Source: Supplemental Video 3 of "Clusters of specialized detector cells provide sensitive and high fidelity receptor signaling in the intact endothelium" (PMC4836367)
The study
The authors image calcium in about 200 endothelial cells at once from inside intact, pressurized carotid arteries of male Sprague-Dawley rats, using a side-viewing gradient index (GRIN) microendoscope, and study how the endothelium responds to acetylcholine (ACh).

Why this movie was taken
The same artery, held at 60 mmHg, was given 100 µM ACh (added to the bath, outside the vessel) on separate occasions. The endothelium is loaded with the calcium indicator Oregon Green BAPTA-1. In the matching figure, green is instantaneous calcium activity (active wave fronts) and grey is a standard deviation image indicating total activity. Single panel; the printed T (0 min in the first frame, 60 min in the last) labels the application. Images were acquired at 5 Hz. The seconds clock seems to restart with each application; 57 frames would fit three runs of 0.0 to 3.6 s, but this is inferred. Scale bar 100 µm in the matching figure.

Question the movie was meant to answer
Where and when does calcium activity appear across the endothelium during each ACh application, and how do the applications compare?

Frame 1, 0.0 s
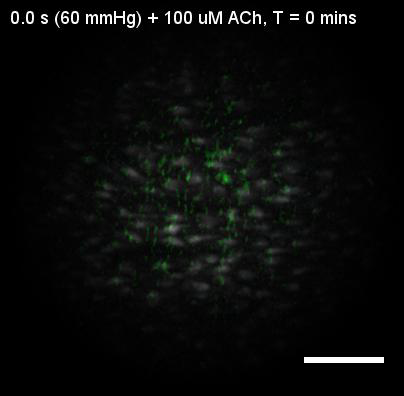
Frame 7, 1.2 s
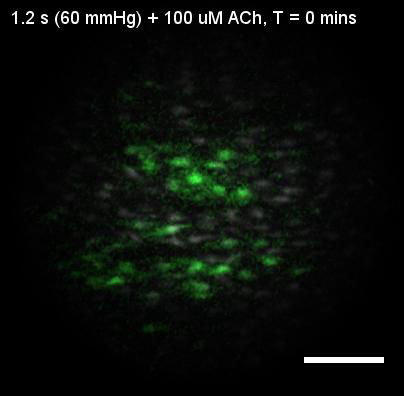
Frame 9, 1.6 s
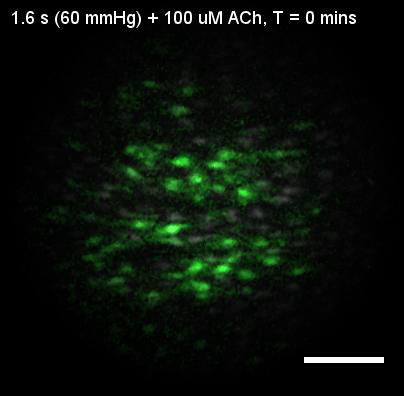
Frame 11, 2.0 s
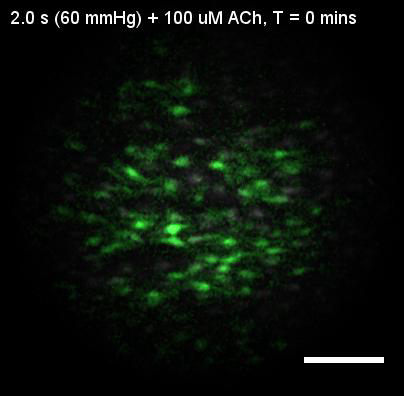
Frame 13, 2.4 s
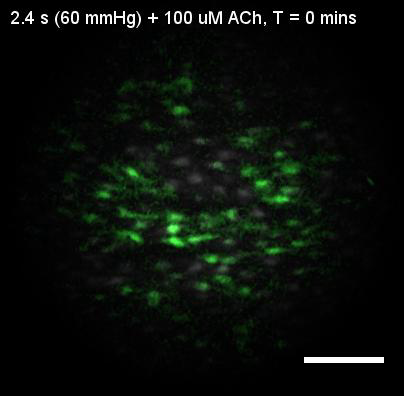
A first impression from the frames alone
Onsets tighten with repeated ACh: late cells move earlier while the first starters do not, and some start later. Seen: at 1.2 s most of the patch is still quiet at 0 min, partly recruited at 30 min and mostly active at 60 min, yet the first band cells are active by 0.2 s in runs one and two and only by about 0.4 s in run three. The notes measured the middle half of onsets as 0.85, 0.60 and 0.44 s. Established: every cell has a latency set by how fast IP3 reaches its release threshold. Inference: a clock offset or uniformly earlier ACh arrival would move all cells together, so opposite shifts need something else. Options are a steeper but later ACh rise, or priming of insensitive cells (fuller stores, sensitised IP3 receptors) with mild desensitisation of the most sensitive ones. The clock zero relative to ACh addition is unknown, so the spread is firmer than the absolute shifts. This is one artery.

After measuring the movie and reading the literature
Third dose makes artery cells respond more together
In one rat artery given the same acetylcholine dose three times, the cells of the lining switched on over a narrower span of time at the third dose, mainly because slow cells caught up; each clip seems to be centred on its own peak, so the movie cannot say whether any cell truly started earlier or later.

When acetylcholine reaches the lining of this artery, cells switch on in a repeatable order, sensitive bands first and a slower remainder after. The first reader proposed that repeating the dose tightens this sequence, with late cells moving earlier while first starters do not, or start later. Three tests that this needs cannot be run here: ACh arrival is not marked, there is no single dose at 60 min, and there is one artery.

The tightening is real in this recording, but it belongs to the third dose. In 82 matched cells the SD of half-maximal onset is 0.62, 0.53 and 0.33 s. The step from 30 to 60 min is clear (0.20 s, p = 0.0002); the step from 0 to 30 min is not (0.08 s, p = 0.08). A threshold-free block measure agrees, though noise in the dimmer first run accounts for a good part of its gap. The change sits in the slow tail: from 0 to 60 min, 23 of 28 late cells are earlier, but only 52 of 82 cells lie closer to the centre. Dropping the twelve latest cells leaves the interquartile range unchanged, 0.44 against 0.43 s. Order is kept (Spearman 0.63-0.78).

The opposite shifts are not established. Peak activity falls on the middle frame in 8 of 9 clips across two movies, so the printed zero seems set from the peak. Any narrowing then makes early cells look later. From 0 to 60 min the earliest third splits 14 earlier, 13 later. The band is clearly early only in run two. The argument for priming plus desensitisation loses its main support.

The cause is untested. Spread shrinks with dose in the paper (Fig. 4H), and by the same measure runs one and two match 100 uM in Video 2 and run three matches 300 uM. A stronger or steeper effective stimulus is the simplest reading: ACh was added to the bath and crossed the wall with about 1000-fold loss. Priming, or change with time, remains possible.

The source calls the pattern consistent on repeat, with amplitude near 0.99 of control. Fig. 6A shows the fuller third recruitment without comment; Fig. 6B aligns the traces, which would hide spread. A related paper reports spread falling as pressure rises over consecutive doses in one artery; the passages I read show repeat controls for amplitude and cell number, not spread. The useful check is a repeat series at constant pressure, scored for spread, with a tracer.

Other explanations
1. Peak-centred clock creates the opposite shifts. For: peak on the middle frame in 8 of 9 clips. Against: does not produce the narrowing; 1 of 9 is a frame off. About 0.85, for the shifts only.
2. Priming of insensitive cells. For: late cells gain most, order kept. Against: steeper ACh does the same; no clear effect after one repeat (0 to 30 min p = 0.08); viability was tested with 100 uM ACh, so T=0 may not be a first exposure (inference from Methods). About 0.15.
3. Desensitised first starters. For: central group rises about 0.3 s later in run 3; 17 of 27 early cells later from 30 to 60 min. Against: removable by a clock shift; 13 of 27 later from 0 to 60 min, a coin toss. About 0.05.
4. Noise or display processing. For: run 1 is dimmer with streaky early frames, and the noise control recovers much of the run-1 spread; green is probably a 5-frame difference of smoothed data, consistent with 1.0 s pulses in every run. Against: run 3 with noise stays narrower than run 1; run 2 to 3 narrowing does not involve run 1. About 0.1 for all of it.
5. Change with time after mounting, regardless of dose. Not excluded; needs a single dose at 60 min. About 0.15.
6. Later oscillations counted as onsets. For: at least one of the 12 latest cells has a small earlier bump, and cell-to-cell order changes in later oscillations (Fig. 7). Against: most of the 12 show none. About 0.05 as main cause.

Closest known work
Nearest: PMC4836367 (source; opened in passages). Same effect on spread, driven by dose (Fig. 4H). Left as new: spread changing between equal doses, in one artery.
PMC4704526 (J Physiol 2015, same method; opened in passages): spread falls over three activations of one artery as pressure goes 60, 110, 160 mmHg (Fig. 7D by caption; figure not viewable here), 20 min wash between; cell number and amplitude 'approximately reproducible' on repeat at fixed pressure (Fig. 4D, n = 5). The passages read give no repeat control for spread and do not mention randomised order.
PMC5345132 (J Vasc Res 2017; opened in passages): jitter FWHM 0.89 s young, 1.70 s aged at 60 mmHg; names altered ACh diffusion; pressure steps upward in order.
PMC7538703 (opened in passages): no repeat-dose spread found.
PMC9165796 (opened in passages): acinar cells, nothing comparable found.
PMC6624746 (abstract only): delayed activation in beta cells, different stimulus.

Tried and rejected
Absolute latency shifts: rejected because the clock looks peak-centred. Steady narrowing at every dose: rejected; 0 to 30 min SD change 0.08 s, p = 0.08, IQR and 13-frame window flat. Whole-field FWHM and 10-90% rise: not monotone, and they mix the roughly 1 s difference filter with spread. 25%-of-peak onset on 55 cells: little narrowing. A uniform compression of all cells: not supported, only 52 of 82 closer to the centre. Drift: at most 0.3 px. A check was refused (no searches left), so the literature search is limited.

